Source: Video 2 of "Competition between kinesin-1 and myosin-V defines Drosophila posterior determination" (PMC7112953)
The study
The authors ask how the RNA-binding protein Staufen, used as a proxy for oskar mRNA, is positioned in the Drosophila oocyte. They alter motor proteins and microtubules genetically and with light.

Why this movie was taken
It tests an optogenetic tool (iLID) in a living oocyte, dissected into halocarbon oil. The germline expresses LifeAct-HA-SsrA, which labels the actin cortex, and Klp10A-GFP-SspB; Klp10A is a kinesin-13. Blue light (488 nm) makes SsrA and SspB bind, bringing Klp10A to actin. The grey signal shown is EMTB-3XTagRFP, a microtubule label (561 nm); the Klp10A and LifeAct channels are not shown. The white box marks the illuminated region (15 x 15 µm) at the lateral cortex. Blue light was given in repeated rounds (15 scans at 1 per second), with one microtubule image after every two rounds. Single panel; printed clock 0 to 661 s, so about 41 s between distinct images if evenly spaced. Exact oocyte stage is not stated for this movie. Scale bar 50 µm.

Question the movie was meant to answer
Does the microtubule signal change during local illumination and, if so, where and when, inside the box compared with elsewhere?

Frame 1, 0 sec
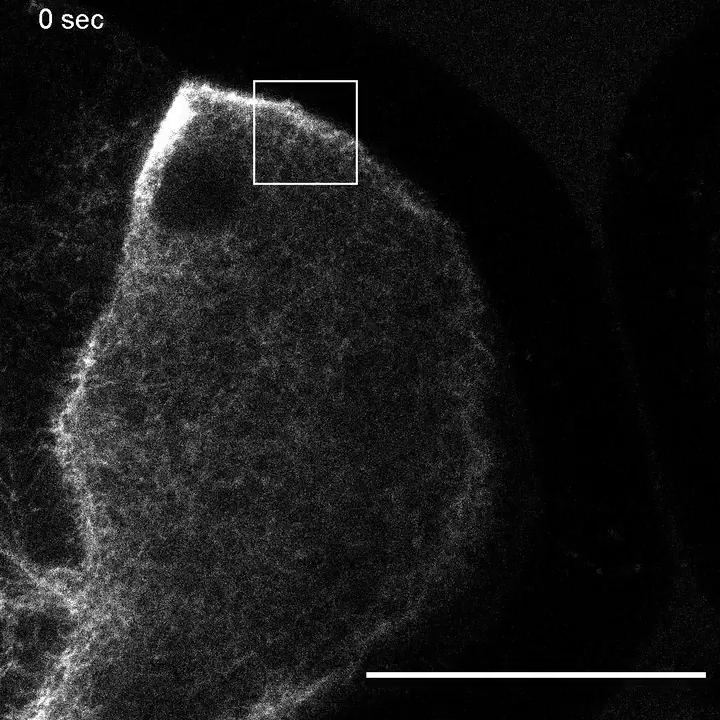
The oocyte holds a polarised microtubule network that motors use to sort mRNAs. From other work, most microtubules grow from minus ends held at the anterior and lateral cortex and few from the posterior, so plus ends point weakly posteriorward on average (PMC4943857); kinesin-1 then carries oskar RNA with Staufen toward the posterior.

Here the EMTB label shows that gradient. Microtubules are densest at the anterior corner, beside a round, microtubule-poor area that is probably the oocyte nucleus, which would make this the dorsal-anterior corner. They continue as a bright band along the anterior margin facing the nurse cells and along the anterolateral cortex, then thin toward the posterior, while a fine, disordered mesh fills the cytoplasm. The surrounding follicle cells are dark because only the germline expresses the label.

The experiment asks whether microtubules can be removed locally. Kinesin-13 does not walk along microtubules to carry cargo; it peels tubulin from their ends. Blue light should tether Klp10A to LifeAct-bound actin, chiefly at the cortex but perhaps also on the actin mesh that other work finds in the oocyte cytoplasm (PMC2034408), so both the cortical band and the mesh in the box could respond. At 0 s both are present there, as the baseline. The unlit cortex on either side and the unlit mesh just deeper are the useful controls; the corner is too bright, largely saturated, to report a modest change.

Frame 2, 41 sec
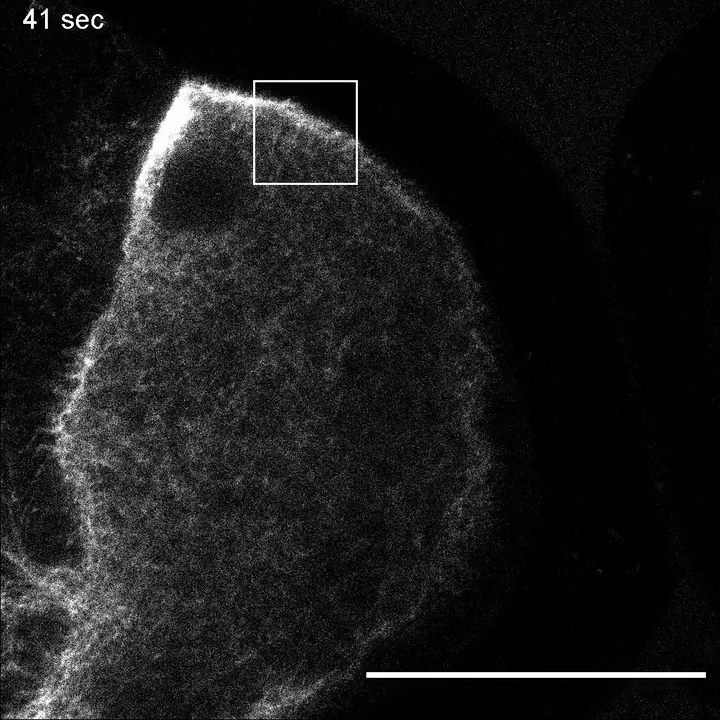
The cortical microtubules have not visibly responded yet. After what is probably the first two rounds of blue light, the boxed cortex keeps its continuous EMTB band with mesh beneath it. Band, boxed mesh, neighbouring unlit cortex and the unlit cytoplasm just deeper all brighten together by roughly a tenth, which fits slight focus settling around this corner rather than added polymer, and leaves no sign of a local loss.

Tethering itself is probably not the slow step. In another oocyte of the same study, blue light over the whole field moved Klp10A onto the cortex and onto fibres in the cytoplasm within about 4 s; its channel is not shown here. Losing the polymer should take longer: Klp10A must collect in the small lit area and remove tubulin faster than regrowth replaces it. Microtubules with minus ends capped at the cortex may also resist at first. Weak recruitment would look the same at this point, so one interval cannot separate delay from failure.

In the central cytoplasm any filament movement over this interval is too small to tell from image noise.

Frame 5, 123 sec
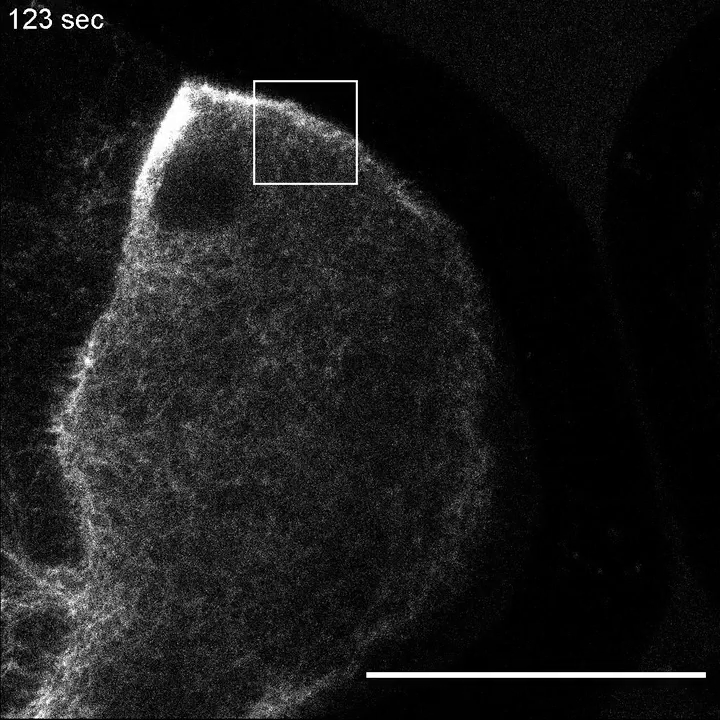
The oocyte may be starting to lose microtubules where it is lit, after what are probably six rounds of blue light. EMTB in the boxed band held at 82 s and at 123 s sits about 5% below its early level, and the mesh beneath it is down by a similar amount. The unlit lateral cortex just posterior has meanwhile become about 10% brighter, as has the unlit cytoplasm just deeper than the box, so the lit region is falling behind surroundings that are brightening.

The difference is small: the two unlit stretches of cortex flanking the box also differ from each other by about a tenth. It is therefore a likely onset rather than a proven one. The band is still continuous and the mesh persists, so any tubulin removal by tethered Klp10A has only begun to outpace regrowth and the supply of new microtubules.

The brightening outside the box probably reflects a slow focus or tilt change. It means that the box must be judged against its immediate neighbours, since its own brightness understates the loss.

Far from the light, along the margin facing the nurse cells, the array keeps its density and its coarse pattern.

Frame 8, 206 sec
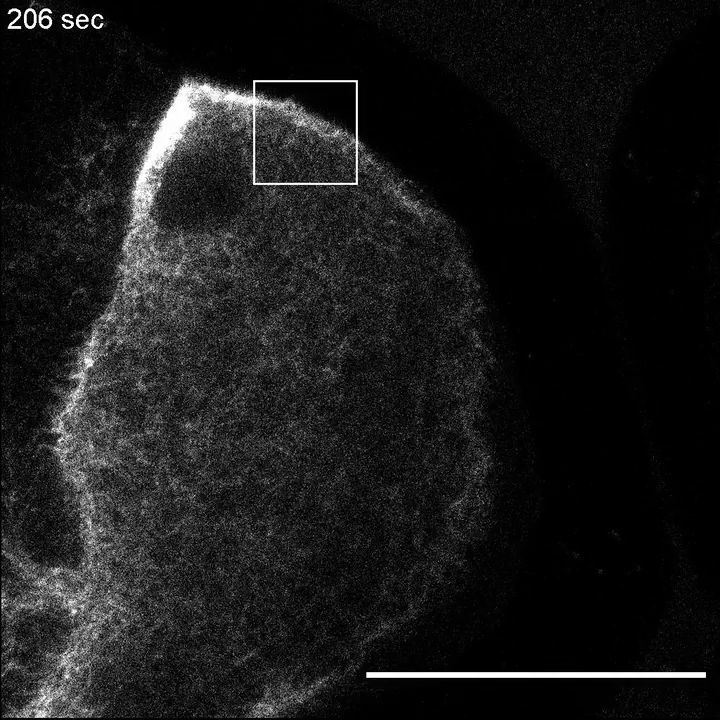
The oocyte now has fewer labelled microtubules in the lit region than in its surroundings, after what are probably ten rounds of blue light. EMTB in the boxed band is about 8% below its early level and in the boxed mesh about 6% below, while the unlit cortex on both sides and the unlit cytoplasm just deeper stand 5-12% above theirs. Relative to these neighbours the lit band has lost roughly 14-21%. The band is still continuous, so this is thinning rather than clearance.

The unlit oocyte changes in a broad gradient: the half around the nucleus brightens slightly and the far, posterior half dims slightly. A slow focus or tilt change would do that, but it would not lower the box against brightening neighbours on all sides.

The loss fits tethered Klp10A removing tubulin slightly faster than regrowth replaces it. Band and mesh decline together, which would be expected if Klp10A is held on cytoplasmic actin as well as at the cortex, or if the mesh filaments grow from the lit cortex; both are guesses. The repeated blue light could also bleach EMTB's red label inside the box alone, a possibility that unlit controls cannot exclude.

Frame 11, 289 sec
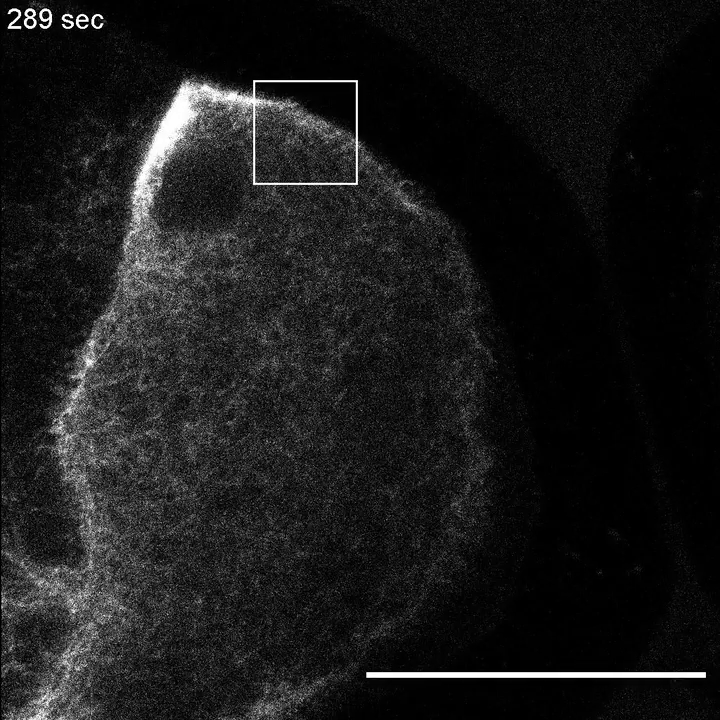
The lit cortex is losing its microtubule signal faster, after what are probably fourteen rounds of blue light. EMTB in the boxed band falls to about 0.86 of its early level at 247 s and 0.79 at 289 s. Unlit cortex on either side does not follow: just posterior it keeps its bright streak at about 1.1, and toward the corner it stays near 1.0. The lit band is therefore some 22-31% below its neighbours.

The loss runs along the whole lit stretch. The end nearer the corner has dropped at least as far as the posterior end; it still looks brighter because it began denser. The mesh in the box is down about 11%, although unlit cytoplasm just deeper is about 14% brighter than early on, so lit mesh and lit band have thinned by similar fractions against their surroundings.

A box-limited decline over minutes fits tethered Klp10A tipping the balance from regrowth toward loss. Gradual bleaching of the label by the blue light would have much the same outline and remains the main alternative.

Along the nurse-cell margin the dense anterior array endures.

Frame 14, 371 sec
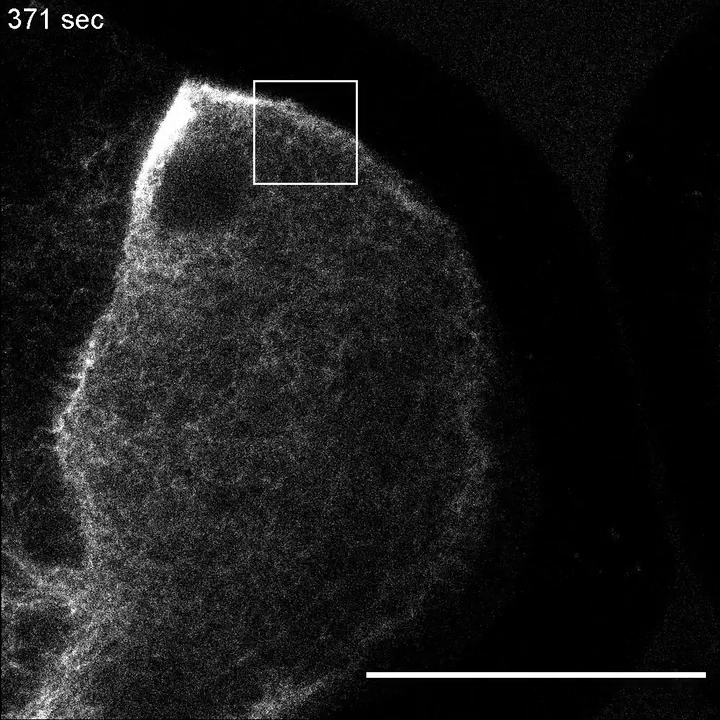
Microtubule loss pauses at the lit cortex while the mesh beneath goes on thinning, after what are probably eighteen rounds of blue light. The boxed EMTB band stays at about 0.78 of its early level at both 330 and 371 s; bright patches in it come and go without changing the total. The boxed mesh slips from about 0.87 to 0.84. Unlit cortex just posterior and unlit cytoplasm just deeper remain above their early levels, so the deficit still belongs to the lit region and is nearly 30% against its neighbours.

The band may have paused because filaments regrow from anchored minus ends. In this oocyte, other work shows that cortical foci of Shot and Patronin hold microtubule stumps that seed new growth (PMC4943857). A pause of one interval is also within image-to-image variation, so it does not yet show a balance.

The mesh does not break into a coarser pattern. It dims fairly evenly, with its filaments still in place, which could mean fewer microtubules per strand or less fluorescent label.

The dense anterior array persists.

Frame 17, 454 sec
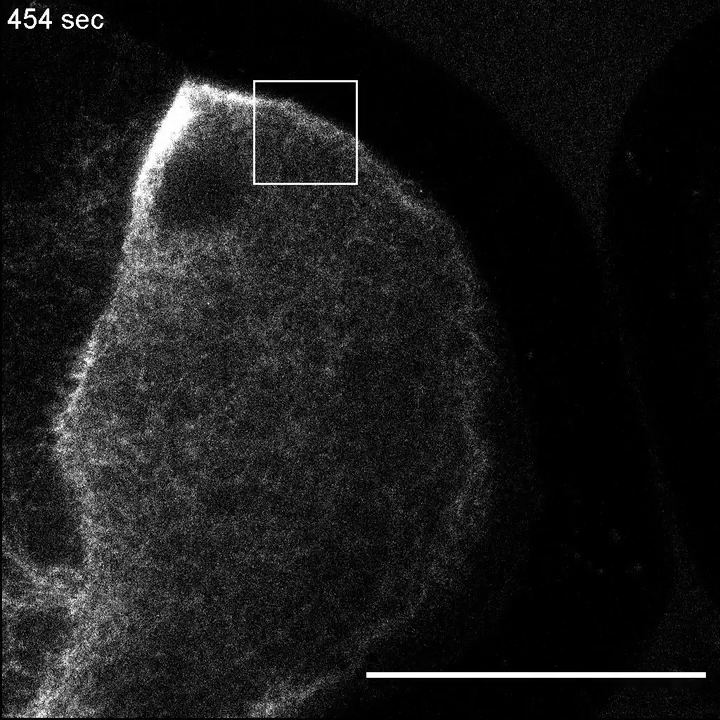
The oocyte's microtubules in the lit box are clearly reduced but not gone, after what are probably twenty-two rounds of blue light. EMTB in the boxed band falls to about 0.73 of its early level at 413 s and 0.71 at 454 s, and in the boxed mesh to about 0.8. The part of the band nearer the corner has lost slightly more, about a third, than the posterior part, about a quarter, yet remains the brighter of the two because it started denser.

The unlit cortex just posterior keeps its streak at about 1.06 of its early level, and the unlit cytoplasm just deeper is still about 15% up. The lit band and mesh are therefore both roughly a third below their surroundings. Slow focus or tilt change cannot make that contrast, because it brightens the surroundings on every side.

This fits tethered Klp10A holding polymer below its former level over the whole lit area while regrowth prevents clearance. Bleaching confined to the box would look similar. The anterior array endures, so the network's overall gradient is not disturbed.

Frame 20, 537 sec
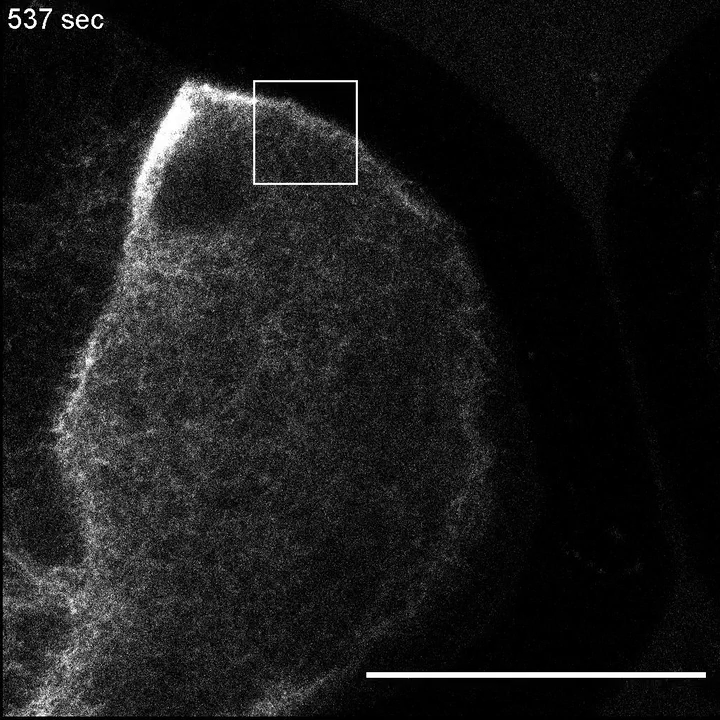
The oocyte holds distinctly fewer labelled microtubules in the lit region than in its unlit neighbours, after what are probably twenty-six rounds of blue light. EMTB in the boxed band is at about 0.70 of its early level at 495 s and 0.66 at 537 s, and in the mesh at 0.78 and 0.76. The cortex just posterior keeps its streak at about 1.06, with unchanged width.

A sustained partial deficit would fit tethered Klp10A shortening microtubules while regrowth limits the loss. In cultured fly cells, Patronin protects minus ends from Klp10A; in the germline, removing Klp10A does not rescue the loss of microtubules without Patronin, so endogenous Klp10A normally matters little there (PMC4943857). Whether the oocyte's capped ends resist Klp10A forced onto actin is therefore a guess, but anchored stubs could keep reseeding filaments.

The area of the probable nucleus has gained about a third in signal since the start. A slow focus shift probably brings more surrounding microtubules into view there; EMTB released from lost polymer is less likely, because the gain spreads broadly beyond the box. The dense anterior array persists.

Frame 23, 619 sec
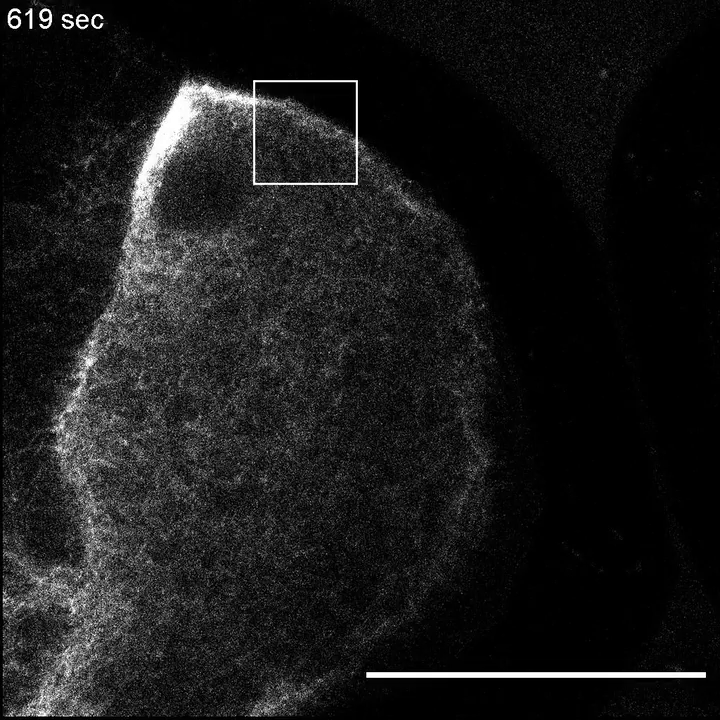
Microtubule loss at the lit cortex is levelling off, after what are probably thirty rounds of blue light. The boxed EMTB band holds at about 0.66 of its early level at 578 s and 0.65 at 619 s, while the boxed mesh creeps down from about 0.74 to 0.71. The unlit streak just posterior keeps its width and its brightness at about 1.05, so the contrast with the box stands: lit band and lit mesh are both nearly 40% below their surroundings.

If Klp10A is tethered there, tubulin removal and regrowth may be approaching a new balance. Rapid release from actin is an unlikely limit: two rounds supply about 30 s of scanning in each 41 s interval, and iLID recruitment in other cells takes around 20 s to reverse (PMC10393062). A limited supply of Klp10A, or protected microtubule ends, could set the plateau. Bleaching balanced by fresh EMTB arriving from unlit cytoplasm would also level off.

Outside the box, the nurse-cell margin and adjoining cytoplasm keep the same coarse filament pattern, and the dense anterior array persists, so overall polarity is probably intact.

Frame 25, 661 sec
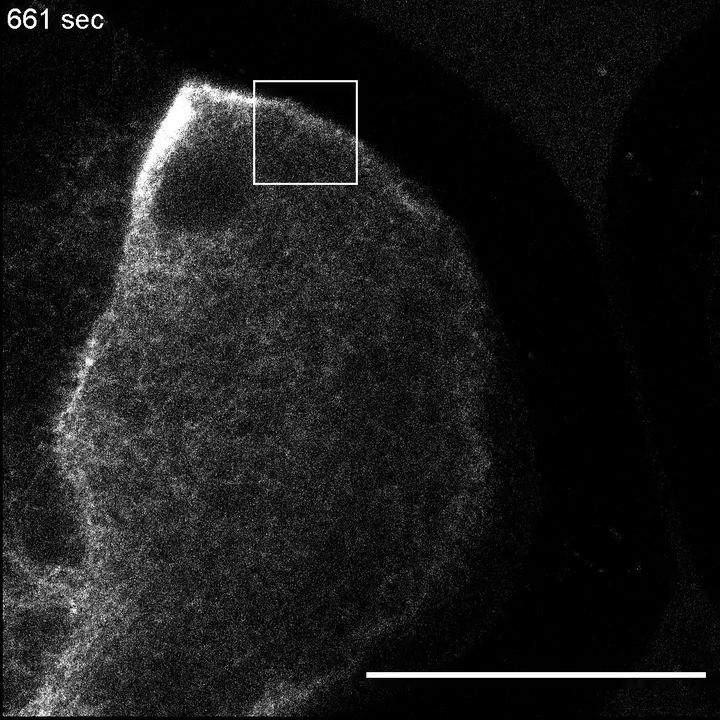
The oocyte ends the recording with its microtubules reduced throughout the lit box but not removed, after what are probably thirty-two rounds of blue light. EMTB is at about 0.65 of its early level in the boxed band and 0.72 in the boxed mesh, little changed since 619 s. Against unlit neighbours, which have not dimmed, both are nearly 40% down. The deficit follows the light: along the cortex it ends within about 3 µm of either side of the box, and it fades over a few micrometres into the cytoplasm.

The decline came gradually from about 120 s, nearly two-thirds of it by 371 s, then flattened after about 540 s. This fits tethered Klp10A removing tubulin until regrowth, probably from protected minus ends, balances it. Bleaching of EMTB's label by repeated blue light could give the same box-shaped, slowing decline, and the surviving filaments keep most of their relative contrast, so the signal alone does not prove that polymer was lost. The same light with Klp10A lacking SspB would separate the two.

The posterior part of the oocyte dims slightly and the region around the nucleus brightens, probably a slow focus or tilt change. The anterior array, and so the overall gradient, persists.

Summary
The oocyte's microtubules form a polarised network that, from other work, lets kinesin-1 bias oskar RNA and Staufen toward the posterior. EMTB shows this network as densest at the anterior corner, along the nurse-cell margin and along the anterolateral cortex, thinning posteriorly, with a fine mesh inside. Blue light should tether Klp10A, which removes tubulin from microtubule ends, to actin. That recruitment was not shown here; in another oocyte of the study, lit as a whole, it took about 4 s and reached cytoplasmic fibres as well as the cortex.

The lit band kept its signal to about 82 s, began to fall behind its surroundings by about 123 s, dropped fastest between 206 and 289 s, and levelled off near 0.65 of its early level after about 540 s. The boxed mesh fell to about 0.72. Unlit cortex beside the box stayed near or slightly above its early level, and unlit cytoplasm just deeper rose by about 15%. Klp10A probably met continued regrowth or protected ends, since the band was never cleared. The dense anterior array persisted throughout.

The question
Yes. The microtubule signal fell gradually and locally during illumination, by about 35% in the boxed cortical band and 28% in the boxed mesh, or nearly 40% for both against unlit neighbours. The decline was detectable from about 120-200 s and nearly two-thirds complete by 371 s. It ran along the whole lit band and ended within about 3 µm of the box along the cortex. Uniform bleaching or a focus shift cannot explain it, because the nearest unlit regions did not dim; the far posterior dimmed by under a tenth. What remains open is the cause: bleaching of the label by blue light inside the box would have the same outline, and this movie has no control without Klp10A recruitment. The saturated anterior corner is a poor control.

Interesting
1. The mesh in the box thinned as much as the cortical band when each is compared with its unlit neighbours. Klp10A may also be held on cytoplasmic actin, the mesh may consist largely of filaments growing from the lit cortex, or the label may have bleached. I am confident of the pattern, not of the cause. Lighting a box wholly inside the cytoplasm, with and without SspB on Klp10A, would separate these.

2. Microtubules are strikingly concentrated at the corner beside the probable nucleus, and this asymmetry lasted 661 s. It could reflect local nucleation or anchoring linked to the nucleus. I am confident of the asymmetry but not of its cause. Regrowth after cold or colcemid, with the nucleus displaced, would distinguish these.

3. Outside the box, the nurse-cell margin and its short projecting filaments kept nearly the same coarse pattern for 11 minutes. They may be stable, anchored bundles, or tracks that persist while individual microtubules turn over. Confidence is moderate for persistence, and low for turnover, which image noise would hide. Fast EB1 imaging with a membrane marker would show growth and cell of origin; photoconverted tubulin would show turnover.

